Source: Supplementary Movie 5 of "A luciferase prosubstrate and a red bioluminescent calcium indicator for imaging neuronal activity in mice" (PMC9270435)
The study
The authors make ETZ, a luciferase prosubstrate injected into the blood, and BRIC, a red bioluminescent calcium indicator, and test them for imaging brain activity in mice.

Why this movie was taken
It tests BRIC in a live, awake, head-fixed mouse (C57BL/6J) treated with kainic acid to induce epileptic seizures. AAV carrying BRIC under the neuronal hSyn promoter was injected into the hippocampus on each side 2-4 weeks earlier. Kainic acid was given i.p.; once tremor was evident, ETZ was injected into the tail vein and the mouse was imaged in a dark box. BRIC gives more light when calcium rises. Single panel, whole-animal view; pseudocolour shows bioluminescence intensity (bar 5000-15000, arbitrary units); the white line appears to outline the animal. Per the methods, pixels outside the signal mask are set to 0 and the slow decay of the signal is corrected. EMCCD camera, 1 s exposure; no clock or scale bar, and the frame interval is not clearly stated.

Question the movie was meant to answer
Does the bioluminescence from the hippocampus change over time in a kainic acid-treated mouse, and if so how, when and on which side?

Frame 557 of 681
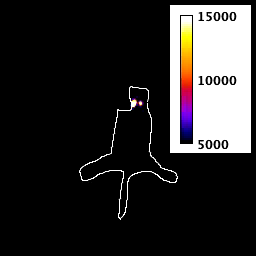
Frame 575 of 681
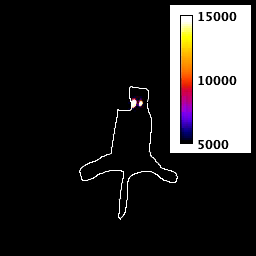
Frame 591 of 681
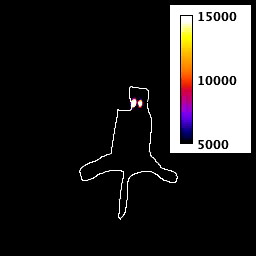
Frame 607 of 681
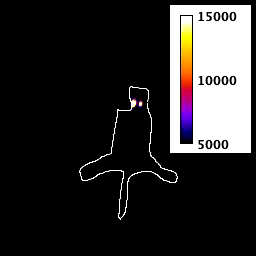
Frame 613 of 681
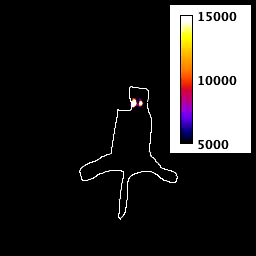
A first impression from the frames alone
The two hippocampi rise together but peak in sequence, left first and then right. Frames: the left margin and saturated area are largest around frames 579-585 while the right focus sags (small at 583). The right then becomes broad and saturated by 591-603 as the left eases, before both are high together at 597-603. Established: CA3 recurrent excitation and commissural connections can couple the two hippocampi. Inference: one brain-wide surge of luciferin or oxygen would not easily peak on each side in turn, so activity may strengthen on one side and then recruit or be handed to the other several seconds later. That delay is far longer than commissural conduction, so it would need slow recruitment, ion build-up or a slow calcium wave. The left core is saturated, so its true peak time is uncertain. Unequal local blood flow is an alternative.

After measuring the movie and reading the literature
Two mouse hippocampi brighten together, peaking at different times
In one late episode in one mouse given a seizure-inducing drug, calcium-reporter light from the two hippocampi rose and fell together, but the left peaked about 16 frames (probably about 16 seconds) before the right, although the right had not started later.

Tests that would settle the cause could not be run: unclipped traces from each side, further kainate mice, a calcium-insensitive control split by side, and electrodes. What follows is 1 event in 1 mouse.

After systemic kainate, light from the calcium reporter in both hippocampi rises for a second time late in the movie. The first reader saw the left peak, then the right, and proposed that activity was handed across the brain.

The display clips the left core almost throughout. I therefore used its unclipped rim, and separately a clipping-aware fit of both foci with shared movement. Both show the left strongest at frames 579-585 and the right from 591 to 603, with smoothed peaks at 583 and 599. The change in right-to-left balance between these windows ranks first of 331 by either method and exceeds nulls in which both sides share one time course. The lag itself is less secure: its 95% interval reaches zero, and 6% of null draws give 10 frames or more.

The handover is not supported. Both sides reach a quarter of their own peak at 561, and the right reaches half earlier, 571 versus 577. Cross-correlation is highest at zero lag, and both fall together at 605-607. A second left maximum near 601 is visible in the rim but vanishes if the fit allows blur. The best description is one bilateral episode whose weight shifts between sides.

The order is clear in 1 of 2 bright phases. In the first, the sides correlate at zero lag at onset, and the two methods disagree about which rises more. The footshock movie gives zero lag, as a shared stimulus should.

Artefact remains possible. The largest sideways shift of the head signal falls in the same window. Shift does not predict the balance elsewhere, but tilt is untested. The authors name motion and blood flow as artefact sources, BREP traces are not split by side, and the balance drifts slowly through the movie.

Figure 4c plots one trace per animal; the last BRIC trace looks like this mouse and suggests about one frame per second. No side comparison was found in the text or reviews. The nearest known work, paired hippocampal slices, shows concurrent discharges with either side leading by milliseconds. What is left as new is a seconds-long difference between maxima inside one common episode, and it needs raw traces from all six BRIC and six BREP mice.

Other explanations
1) Left-to-right handover by slow recruitment or a spreading wave (the first reader's inference). For: left maximum 16 frames earlier. Against: the right starts no later; common fall; zero-lag correlation maximum; no clean repeat. About 10%.
2) Movement or a changed optical path. For: the largest horizontal-shift swing of the record (-0.26 px) falls in the same window, rank 1. Against: shift is fitted; in quiet frames it does not predict R/L (r=0.003, predicted contribution 0.006); with blur allowed the swing stays 0.27. Tilt or roll is untested. About 15%.
3) Unequal blood flow, oxygen or substrate. For: the authors name blood flow as an artefact source; BREP traces change slightly; the R/L ratio drifts from 0.8 to 1.3 over the movie. Against: BREP traces lack bumps of this size, but are not split by side. About 14%.
4) Noise, clipping, codec or colour-scale artefact. For: lag interval touches zero; 6% of null draws give a lag of 10 or more; imperfect fit, and the null simulation used less noise (1300) than the fit residual (1859). Against: the swing exceeds both nulls, and no exact duplicates among kept frames. About 6%.

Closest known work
Nearest: PMC7854570 (opened in passages), bilateral mouse hippocampal slices; in 37 discharges from five slices, ictal discharges were concurrent with mean onset lag 61 ms and either side could lead. Same: coupled hippocampi, common episode, variable leader. Left as new: maxima about 16 frames apart within one common episode in a living kainate mouse, in 1 event.
PMC9270435 (source, opened): same recording, one trace per mouse, no side comparison.
PMC4770289 (opened in passages): kainate in freely moving mice, CA1 calcium waves with mean half-width 31 s; no left-right comparison found.
PMC6418290 (opened in passages): fibre photometry after kainate; no bilateral timing found.
PMC13607438 (opened in passages): PTZ seizures in rats, bilateral electrodes, spreading depolarisation near-simultaneous across regions; hippocampal latency 40.4 +/- 14.6 s dorsal. Differs in drug, species and signal.
PMC8044138 (opened in passages): systemic kainate seizures ending in spreading depolarisation; side timing not found.
PMC5884800 (opened in passages): optogenetic afterdischarges recruiting the contralateral side; focal stimulation.
PMC6102375 (opened in passages): intrahippocampal kainate; no relevant side timing found.

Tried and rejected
A first colour-bar inversion used wrong limits and was discarded (redone). The first zoom missed the foci. Blur as the cause of left spread with right sag: right core and ring do not trade off, though the core is mostly clipped by then, and a blur term leaves the swing. Lateral shift as cause: not supported by regression. R(t)=L(t-16) as the main account: correlation maximum is at zero. Phase 1 as an independent repeat: withdrawn as equivocal, because rim and fit disagree. A null simulation at the full residual noise was not run.

